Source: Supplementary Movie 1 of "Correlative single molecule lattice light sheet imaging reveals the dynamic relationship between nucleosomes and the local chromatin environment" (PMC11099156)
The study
The authors use lattice light sheet microscopy to follow single nucleosomes in live cells while imaging the surrounding chromatin, to relate nucleosome motion to local chromatin density.

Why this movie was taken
It shows the chromatin channel and its classification, without single-molecule tracks. The cell is a Cos7 (fibroblast-like) cell stably expressing HaloTag-histone H2B, apparently untreated. Left: chromatin, H2B labelled with Janelia Fluor 525; brighter means denser. Right: the same slice, with each voxel inside the nuclear mask assigned by intensity to one of seven chromatin density classes; blue is outside the mask. No colour key is printed; compared with the left panel, green appears sparsest and grey densest. Z and T are printed: the movie seems to step through depth at T=0 (from Z=-1607 nm), then to play time at Z=0, so early changes are changes of plane. The clock ends at 24.5 s, apparently in 0.5 s steps, but the text gives about 5.5 s per volume, so true spacing is unsure. No scale bar; voxels are 110 nm laterally.

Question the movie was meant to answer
How are chromatin regions of different density arranged in the nucleus, and how much, if at all, does the arrangement change over the recording?

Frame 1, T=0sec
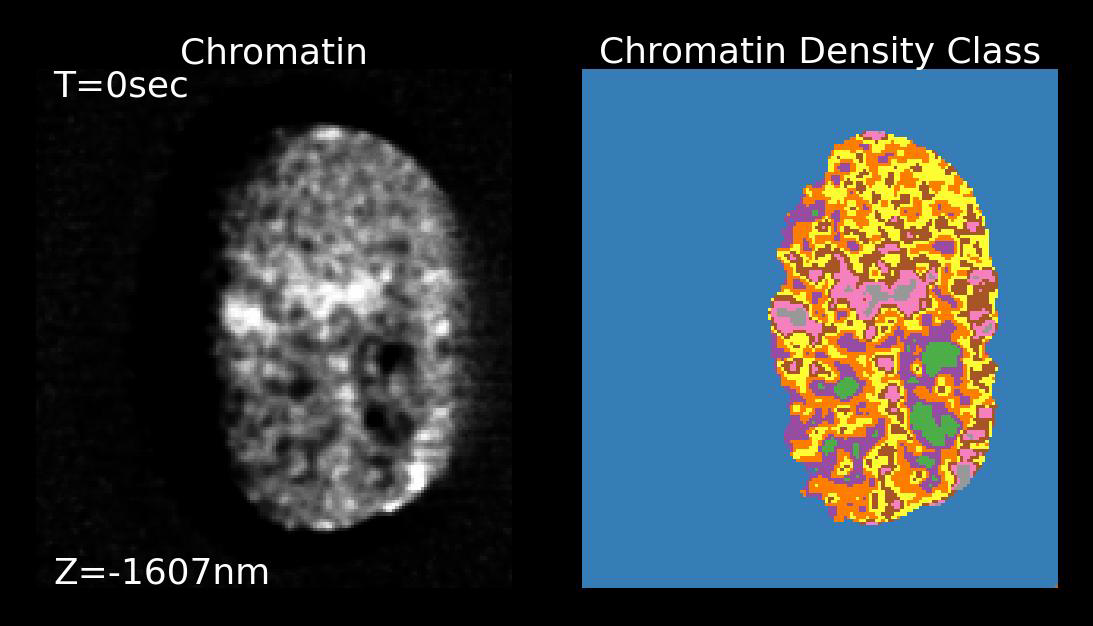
This is the nucleus of a living Cos7 cell, where DNA is wrapped around histone octamers as nucleosomes and the fibre is packed to different degrees. HaloTag-H2B joins those nucleosomes, so JF525 signal reports local chromatin density, with each voxel averaging many nucleosomes. In mammalian nuclei generally, dense heterochromatin tends to lie against the lamina and around nucleoli and is mostly silent, while looser chromatin is more accessible to transcription machinery. Thermal motion and ATP-dependent processes jostle the fibre, while polymer linkage and tethering limit how far it moves. The experiment asks how these density domains are arranged and whether they hold their places over seconds.

The nucleus is in interphase: its chromatin forms a continuous, mottled network within a smooth oval outline, with no separate condensed chromosomes. Intermediate classes fill most of this slice and interweave finely. The densest class sits in the core of a band across mid-nucleus and in patches at the edge, each enclosed by progressively looser chromatin. The edge patches are probably lamina-associated heterochromatin, but the rim is not uniformly dense. Several H2B-poor pockets in one half are probably nucleoli or interchromatin space; without a nucleolar marker, I can't say which. This is one plane at one instant, so it says nothing yet about motion.

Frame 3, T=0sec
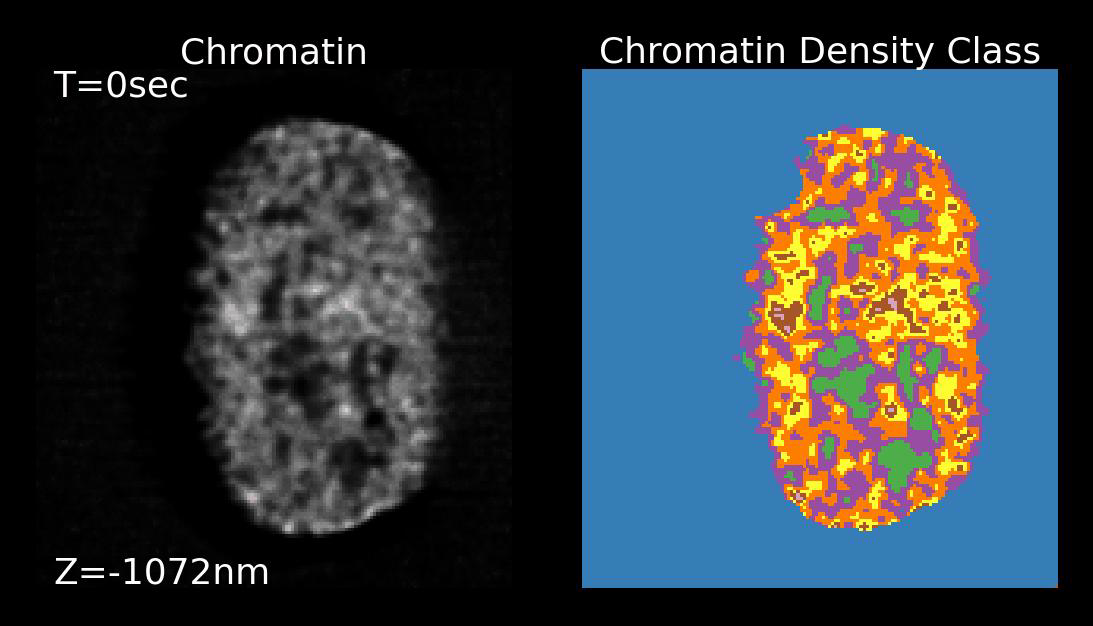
Little of this change can be chromatin rearranging: these planes belong to one stored volume at clock zero, and the plane has moved 535 nm through the nucleus, so the differences show how density is layered in depth. The mid-nuclear band and its edge patches weaken steadily and lose the densest class, until only moderately dense cores remain in roughly the same places and looser classes take over most of the slice. The first plane probably lay nearer the nuclear surface, cutting through heterochromatin held against the lamina; that would make the band partly peripheral chromatin seen face-on. Part of the drop is probably optical, because the first plane is the end of the stack, the whole section loses about a fifth of its signal in one step, and classes follow intensity.

The H2B-poor space opens up as the plane moves inward. Pockets in the same half widen and join, and new narrow gaps appear in the other half, so such space is not restricted to one side. The broader pockets fit nucleoli and the narrow gaps interchromatin channels, but neither is marked.

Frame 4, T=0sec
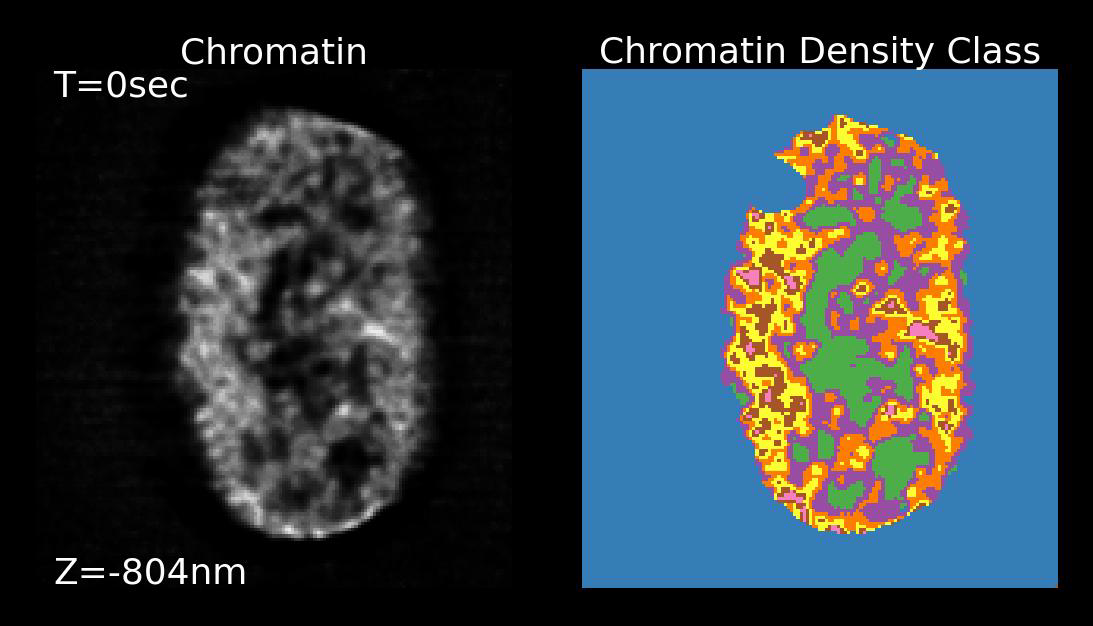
The chromatin is still seen in one stored volume, but 268 nm deeper its density is arranged from edge to centre: compact domains line both flanks, while H2B-poor space merges into an irregular cavity through the interior. Dense classes that had shrunk to small cores now return along the flanks, though almost nothing yet reaches the densest class. A shell of peripheral heterochromatin, cut face-on near the surface and closer to edge-on here, would explain both planes. One flank is many voxels thick, more than lamina contact alone would give, so the plane probably crosses a sloping surface there.

A compact strand runs inward from the opposite flank, and isolated dense foci sit among the sparse space. These could be chromatin bordering nucleoli, or an envelope fold in the strand's case. H2B signal continues through the notch in the class map, so the notch is a masking gap, not an indentation of the nucleus.

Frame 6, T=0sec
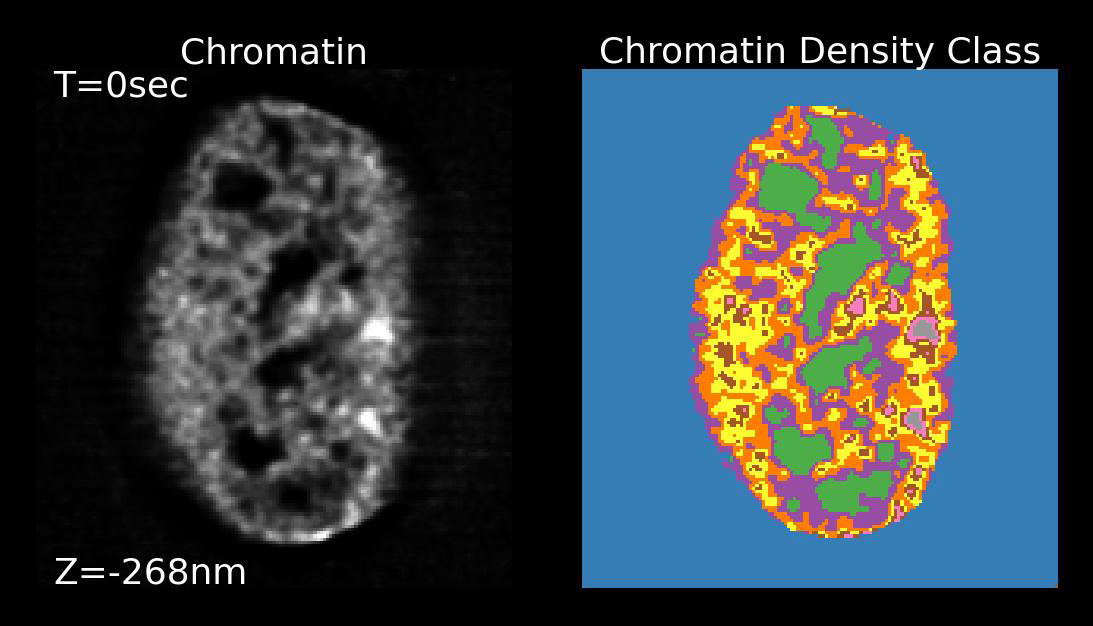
The chromatin is still caught at one instant, 536 nm deeper, and here its looser and denser parts separate into more distinct compartments. A bridge of moderately dense chromatin now divides the irregular interior cavity into rounded or elongated H2B-poor pockets, some with sharp borders. The larger ones fit nucleoli better than narrow interchromatin channels do, though without a marker that remains a guess.

Near one flank, the compact strand gives way to a blocky focus that reaches the densest class, with a second focus further along that flank. The first recurs at the intervening depth, so it is a body with real thickness, which makes an envelope fold less likely. Both are probably constitutive heterochromatin, such as clustered satellite repeats, with graded looser chromatin around them.

The opposite flank loses much of its dense chromatin as the nuclear outline expands outward there, supporting the sloping-surface explanation. The class map now covers the former notch, as expected of a masking gap.

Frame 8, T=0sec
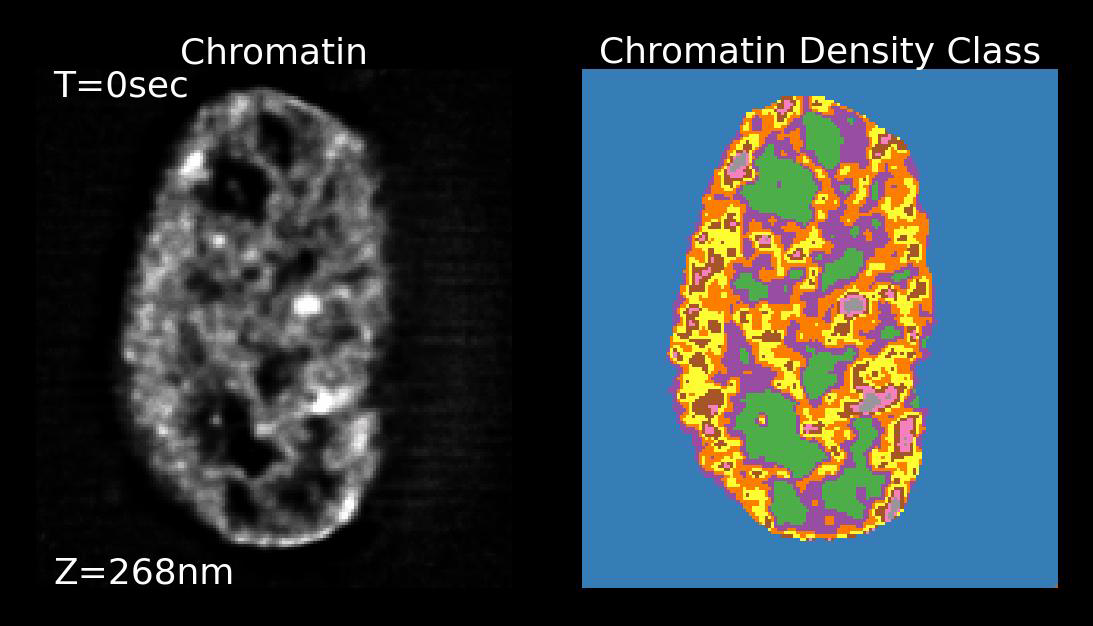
The chromatin is still sampled in one stored volume, and crossing another 536 nm of depth shows that its densest domains are compact bodies scattered through the interior as well as along the edge. The upper blocky flank focus is gone from this plane, while a compact focus now lies well inside the nucleus and another sits between the envelope and a large H2B-poor pocket. The interior focus holds its lateral position over the last 268 nm, as expected of a discrete heterochromatin body.

The pocket near one pole widens, and so does one toward the other pole, while the central ones shrink. Each widened pocket encloses a small isolated H2B spot. Intranucleolar chromatin, perhaps rDNA, would explain these, strengthening the nucleolar reading without proving it.

Both flanks shift the same way by about 0.7 to 0.8 µm, although interior landmarks move less than 0.2 µm, so the planes probably cut a flat nucleus obliquely. Light-sheet stacks of this kind are taken at an angle to the sample (PMC9360440), so each flank may be largely an upper or lower face of the flattened nucleus.

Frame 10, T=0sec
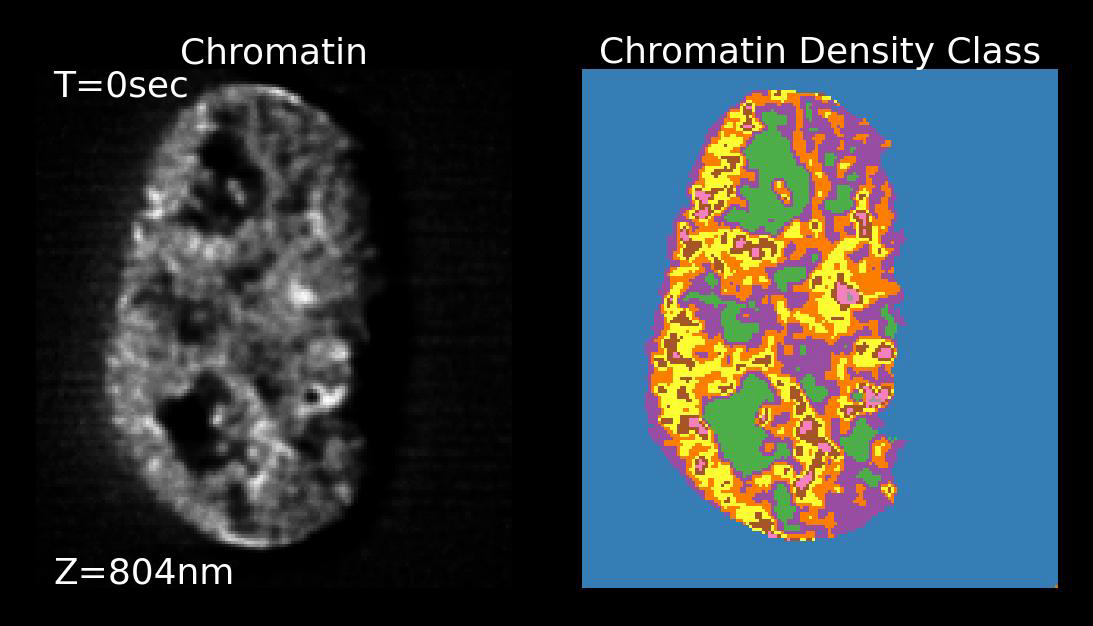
The chromatin is still read at a single moment, and 536 nm further through the nucleus its dense bodies and H2B-poor pockets prove to have real depth. The interior focus stays close to its lateral position, though it mostly drops below the densest class, as if the plane were leaving a compact heterochromatin body, with some axial blur adding to its apparent height. The focus near the flank now curls around a small H2B-poor hole, perhaps chromatin enclosing a nuclear body or small nucleolus.

The spots inside the two large pockets grow. The lower one now meets chromatin bulging in from the pocket wall, so "isolated" was true only of the earlier plane; it may be the tip of a strand entering the pocket. That fits nucleolus-associated chromatin as well as rDNA.

Both flanks shift the same way again, supporting tilt. The receding flank becomes ragged and loses its dense patches, probably because the plane grazes a sloping surface there.

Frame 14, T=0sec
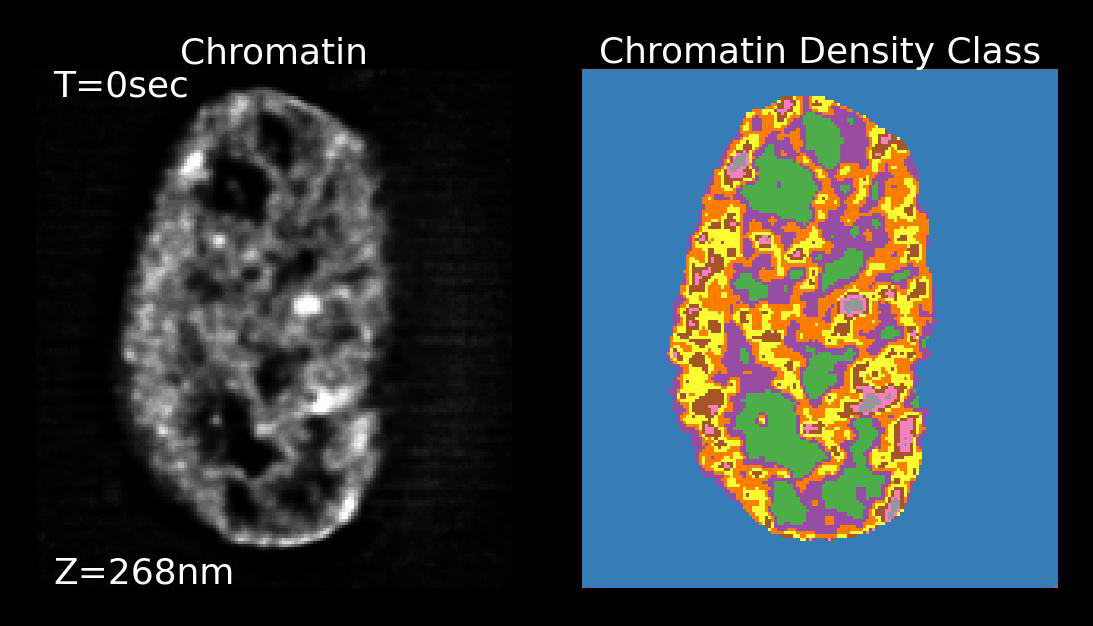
The chromatin itself does nothing new on the return. The scan reaches 1072 nm, then steps back to 268 nm with the clock still at zero, and the repeated planes are the same images, so this is one stored volume viewed in reverse. The match is therefore no evidence that the domains hold still.

The one deeper plane does add structure. There, the H2B spot in the lower large pocket meets a broad, dense bulge from the wall. It stands alone again closer to 268 nm, which favours a chromatin strand projecting into a probable nucleolus over a free-floating patch; in HeLa and KB cells, condensed chromatin extends from a shell around the nucleolus as strands inside it (PMC5708645). The small H2B-poor hole near the flank spans at least 536 to 1072 nm but is absent at 268 nm, as a compact nuclear body would be, allowing for axial blur. The interior heterochromatin focus also persists, broader and mostly below the densest class.

Denser classes spread along the opposite flank at 1072 nm, perhaps where the plane cuts sloping peripheral chromatin. This is also the last plane of the stack and the whole section brightens by about a seventh, so part of that density is probably optical.

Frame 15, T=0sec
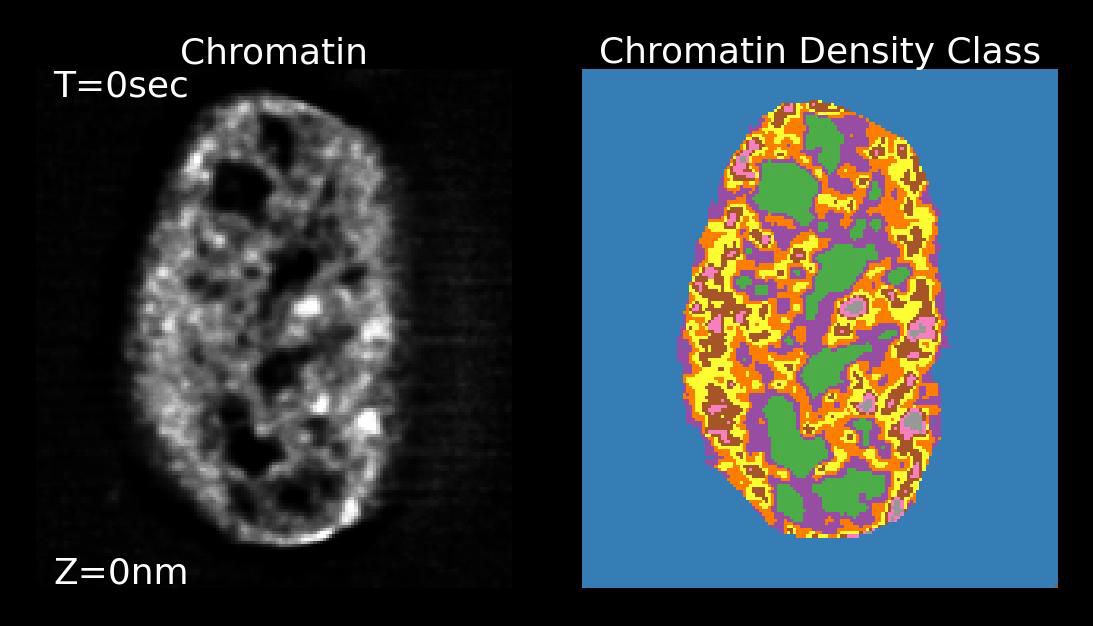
The chromatin is still at one instant, now 268 nm away at Z=0, the plane on which the time series should start, so this pattern is the baseline for judging any movement.

The compact interior focus stays in the densest class at nearly the same lateral position, supporting a discrete heterochromatin body. The H2B spots in both large pockets vanish within this one step. That fits chromatin strands whose tips end between these planes better than columns crossing the whole pocket, although only the lower one was seen joining the wall.

Next to the interior focus, the central H2B-poor pockets widen and lengthen, separated by bridges of looser chromatin. The elongated dense strand near the flank shrinks to a small focus, while separate dense patches appear along the adjacent edge, probably peripheral heterochromatin. Both flanks shift together again, as expected of a tilted nucleus, so the shift is not evidence of movement.

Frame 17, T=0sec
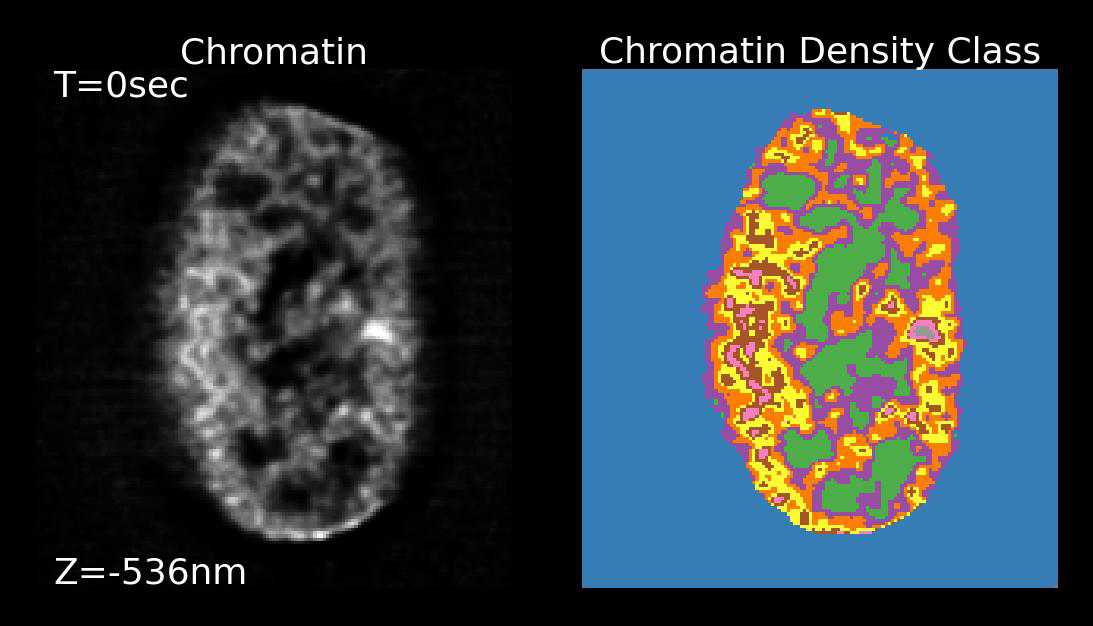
The chromatin is still held at clock zero: the scan has run back through Z=0 to 536 nm on its other side, through planes already shown.

The dense patches I assigned to the edge at Z=0 now prove continuous with the two blocky flank foci. The upper one keeps its lateral position through all three planes while the envelope slopes away from it, which fits a compact heterochromatin body touching the periphery over only part of its depth, not a sheet along the lamina. The lower one ends between -268 and -536 nm, and the interior focus breaks into weaker fragments by -268 nm.

The large pockets near both poles narrow, as closed, rounded nucleoli might, while the central ones broaden and merge, more like interchromatin space. Along the opposite flank, dense classes form thin, winding strands, probably peripheral chromatin cut obliquely.

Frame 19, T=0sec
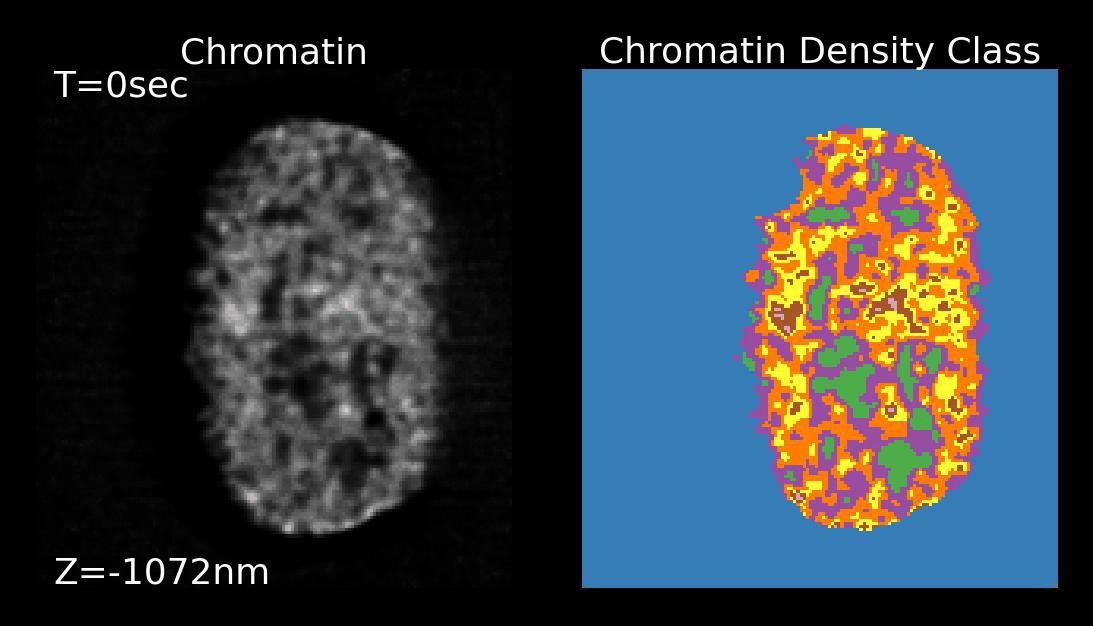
The chromatin is still caught at one instant, as the scan returns 536 nm toward the first plane, and here it closes over the H2B-poor interior. The central cavities narrow and break up, and intermediate classes fill most of the section, as expected near a chromatin-rich nuclear surface. Since central and polar pockets both taper, their narrowing doesn't separate nucleoli from interchromatin space, as I suggested last time.

The upper blocky focus loses its densest core by -804 nm and stretches into a strand running inward. At -1072 nm a weaker, bent strand lies along much the same inward path, so the focus and strand are probably one irregular heterochromatin domain. A smaller interior focus holds its lateral position through all three planes while the flanks shift, again favouring tilt.

The notch in the class map returns where H2B signal is dim but present, confirming a masking gap. These planes were shown earlier at the same zero time, so their agreement cannot show stability.

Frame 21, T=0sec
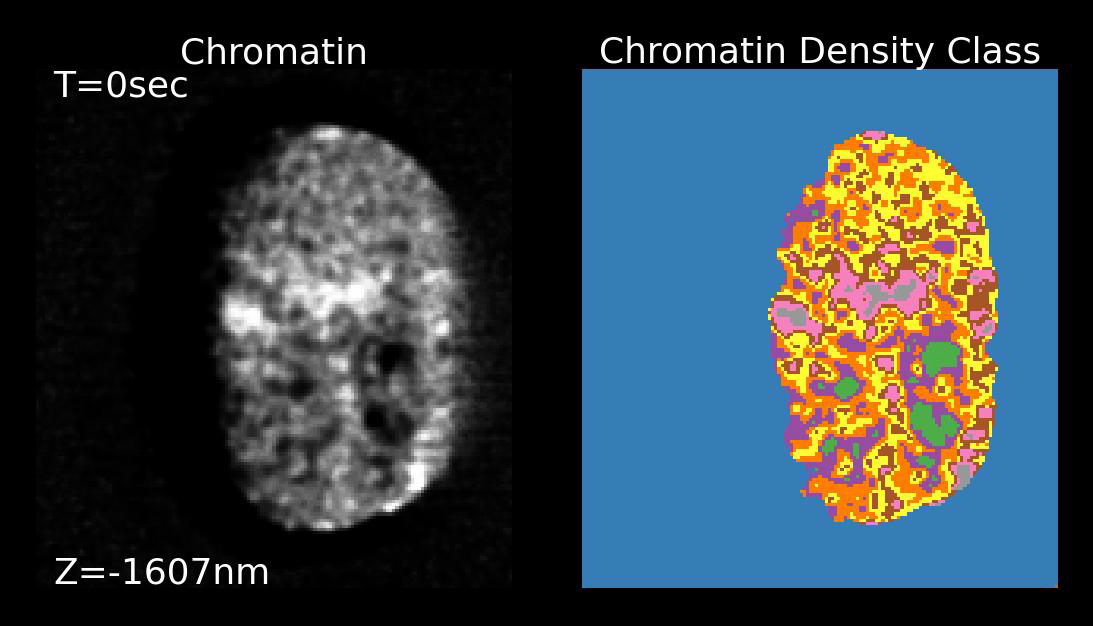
The chromatin has still had no time to move: the scan is back at the plane where it began, 535 nm from the last, and its densest domains reappear. The mid-nuclear band and the flank patch are weak at -1072 nm, intermediate at -1340 nm and reach the densest class here, in nearly the same lateral positions. They are therefore probably domains that thicken toward this surface, with axial blur smoothing the change. A dense patch also builds along the opposite lower edge, probably lamina-associated heterochromatin.

Two sharply bordered H2B-poor pockets stay open near that edge while the central cavity shrinks, so my statement that chromatin closes over the interior was too broad. They also mean this plane has not reached a continuous chromatin layer under the envelope, so face-on lamina chromatin can't explain the whole section. Compact foci line the pockets' inner side, as perinucleolar heterochromatin might. The general shift to denser classes is probably partly optical, since this is the end plane of the stack and the whole section gains about a quarter in signal in the last step; the band and patches still stand out from the chromatin around them.

